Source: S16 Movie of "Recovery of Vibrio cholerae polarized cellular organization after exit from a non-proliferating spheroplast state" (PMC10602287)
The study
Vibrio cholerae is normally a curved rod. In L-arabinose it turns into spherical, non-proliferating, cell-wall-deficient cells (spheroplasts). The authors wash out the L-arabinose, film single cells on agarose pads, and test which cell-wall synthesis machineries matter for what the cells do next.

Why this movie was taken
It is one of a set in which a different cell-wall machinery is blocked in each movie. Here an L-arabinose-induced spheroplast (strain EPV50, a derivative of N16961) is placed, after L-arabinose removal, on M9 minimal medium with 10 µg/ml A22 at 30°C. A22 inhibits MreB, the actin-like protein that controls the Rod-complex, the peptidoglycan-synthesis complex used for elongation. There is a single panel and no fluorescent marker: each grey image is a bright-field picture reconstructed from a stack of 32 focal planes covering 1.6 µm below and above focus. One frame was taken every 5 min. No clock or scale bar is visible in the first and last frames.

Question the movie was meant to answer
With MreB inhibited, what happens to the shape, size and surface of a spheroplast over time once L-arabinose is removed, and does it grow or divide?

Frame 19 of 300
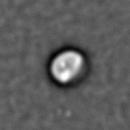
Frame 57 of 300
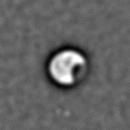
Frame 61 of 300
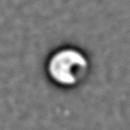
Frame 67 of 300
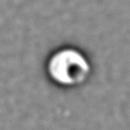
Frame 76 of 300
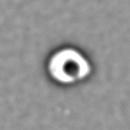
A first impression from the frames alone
Cytoplasm engulfs a large periplasm-like pocket with MreB inhibited, at a site already marked by the initial asymmetry. Seen: the bright body fades into a broad dark margin on one flank from frame 1. That flank flattens (frames 35-43), turns concave (52), becomes a deep pocket inside a faint outer rim (57-61) and is almost enclosed by frame 76. Inference: the pocket is periplasm bounded by inner membrane. Engulfment would then be a membrane or osmotic process that does not need MreB-guided wall synthesis, and the starting lopsidedness would predict where it happens. In untreated cells of the study a similar hollow holds a periplasmic marker, but this movie has no marker.

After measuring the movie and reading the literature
Cell swallows its periplasm bulge with MreB blocked
In the one cell filmed, a wall-deficient cholera bacterium with the shape protein MreB drugged still folds its cell body around a side pocket, on the side that was lopsided from the start, as the authors themselves show and report.

Vibrio cholerae spheroplasts made with L-arabinose are lopsided: the cytoplasm sits to one side and spare periplasm forms a crescent on the other. The question was whether the cell still swallows that crescent with MreB inhibited by A22, and whether the lopsidedness says where.

What cannot be shown here comes first. There is one A22 spheroplast, without a marker. That its pocket is periplasm is analogy, and the degree of MreB inhibition, membrane synthesis and osmotic flow are untested.

The event itself is real. The flank flattens by frames 35-43, dents by 47-52, becomes a deep pocket under a faint rim by 57-61, and is nearly closed, mainly by one lip, by 76. Solidity falls from 0.97 to 0.71, confirmed with a second threshold. Grey scaling drifts and exaggerates contrast but does not make the dent. The early margin points to about -20 to -33 degrees, and the pocket opens at about -20.

Other movies identify such pockets. In 3 of 3 marked untreated cells a periplasmic crescent is present from the first frame and the dent forms on that side, though the marker drifts by 30-40 degrees in two of them. Both Rod-inhibited cells, A22 and mecillinam, form the hollow. The one cefsulodin cell, with bifunctional synthases blocked, shows no dent to frame 101 beside a growing pale bulge; its later dark spots are separate vacuoles.

That last case decides the interpretation. Independence from MreB does not make engulfment purely membrane-driven or osmotic, since the authors find it needs another wall-building system, with PBP1a at the pocket's edge. Marker area also shrinks rather than swells in S1 and S2, within the limits of bleaching and single-plane imaging.

Some measurements go against a tidy story. Dent to hollow took about 29 frames with A22 against 9-12 untreated, but about 12 with mecillinam, so the paper's slowing shows for this step in only one of two cells.

The source paper has the finding. Fig 2C is this cell. The text says engulfment occurs but takes longer with A22 or mecillinam, that bulges come from the pre-existing crescent, and that the Rod complex is not essential for eliminating the excess. One-sided condensed periplasm in V. cholerae spheres was known earlier.

What is left is a weak lead: the A22 cavity takes 8-10 hours to vanish, but the mecillinam cell clears its hollow in about two. Whether a vesicle is expelled cannot be judged, because the same view misses known vesicles in untreated cells. The finding is true and already published.

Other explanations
1. Purely membrane-driven or osmotic engulfment with no wall synthesis: about 5%. For: none direct. Against: cefsulodin blocks it (1 of 1 movie; text). The red marker area falls rather than grows while engulfment proceeds in 2 of 2 cells compared: S1 191 to 155 px (frames 1-37), S2 246 to 147 (1-43). Threshold, bleaching and single-plane imaging limit this, so fluid accumulation is disfavoured, not excluded, and it was not measured in S16.
2. Focus or display artefact: under 2%. Scaling exaggerates contrast, but the dent precedes most of it and survives two thresholds.
3. Cytoplasmic vacuole made de novo, as in enlarged L. amnigena spheroplasts: about 3%. Against: the hollow starts open at the flank. Late cefsulodin cells do make such vacuoles.
4. Residual MreB activity at this dose: about 10% as a contributor, not excludable from S16. Against: the paper reports that 10 µg/ml A22 blocks elongation of growing rods (its S14 movie was not opened, the five-movie limit being used), S16 never elongates or divides, and mecillinam acts on PBP2 with the same outcome.

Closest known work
PMC10602287 (source, opened): same cell, same event, same conclusion about the Rod complex. Nothing of substance is left as new; it lacks only angle measurements and a description of the slow cavity loss.
PMC4401780 (opened): V. cholerae spheres made by cell-wall antibiotics have periplasm condensed in one compartment that pushes the cytoplasm aside; same starting anatomy, no engulfment in the passages read.
PMC7264237 (opened): vacuoles in enlarged L. amnigena spheroplasts with a large periplasm; differs in organism, and vacuoles arise inside the cytoplasm.
PMC12528386 (opened, searched words not found; abstract): A22 widening linked to periplasm size in E. coli; no engulfment seen there.
Source reference 49 (recovery of antibiotic-induced spheres) is cited for the aPBP/Rod split; not identified or read.

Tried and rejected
- No external vesicle in S16: withdrawn as evidence. The positive control failed; vesicles seen by red marker in S1 and S2 are not clear in the stretched bright-field.
- Display artefact: scaling shifts are real but do not make the dent.
- Exact site prediction: only approximate. The marker turns from -31 to about -73 in S1 by frame 37, stays within about 12 degrees in S2 to frame 41, and moves from -26 to about +12 in S3 by frame 58; cell rotation was not separated.
- Threshold-based pocket angle in frames 1-30 follows internal texture; margin vector at frames 67-76 (126, 102) is meaningless once the hollow is enclosed.
- Solidity in S17 frames 1-29 (0.70-0.89) is set by a bright spot, not a dent. The dark-area measure misses the S3 pocket until frame 67 though a dent is visible at 50-54, so its zeros are not proof of absence; S12's negative rests also on the pictures.

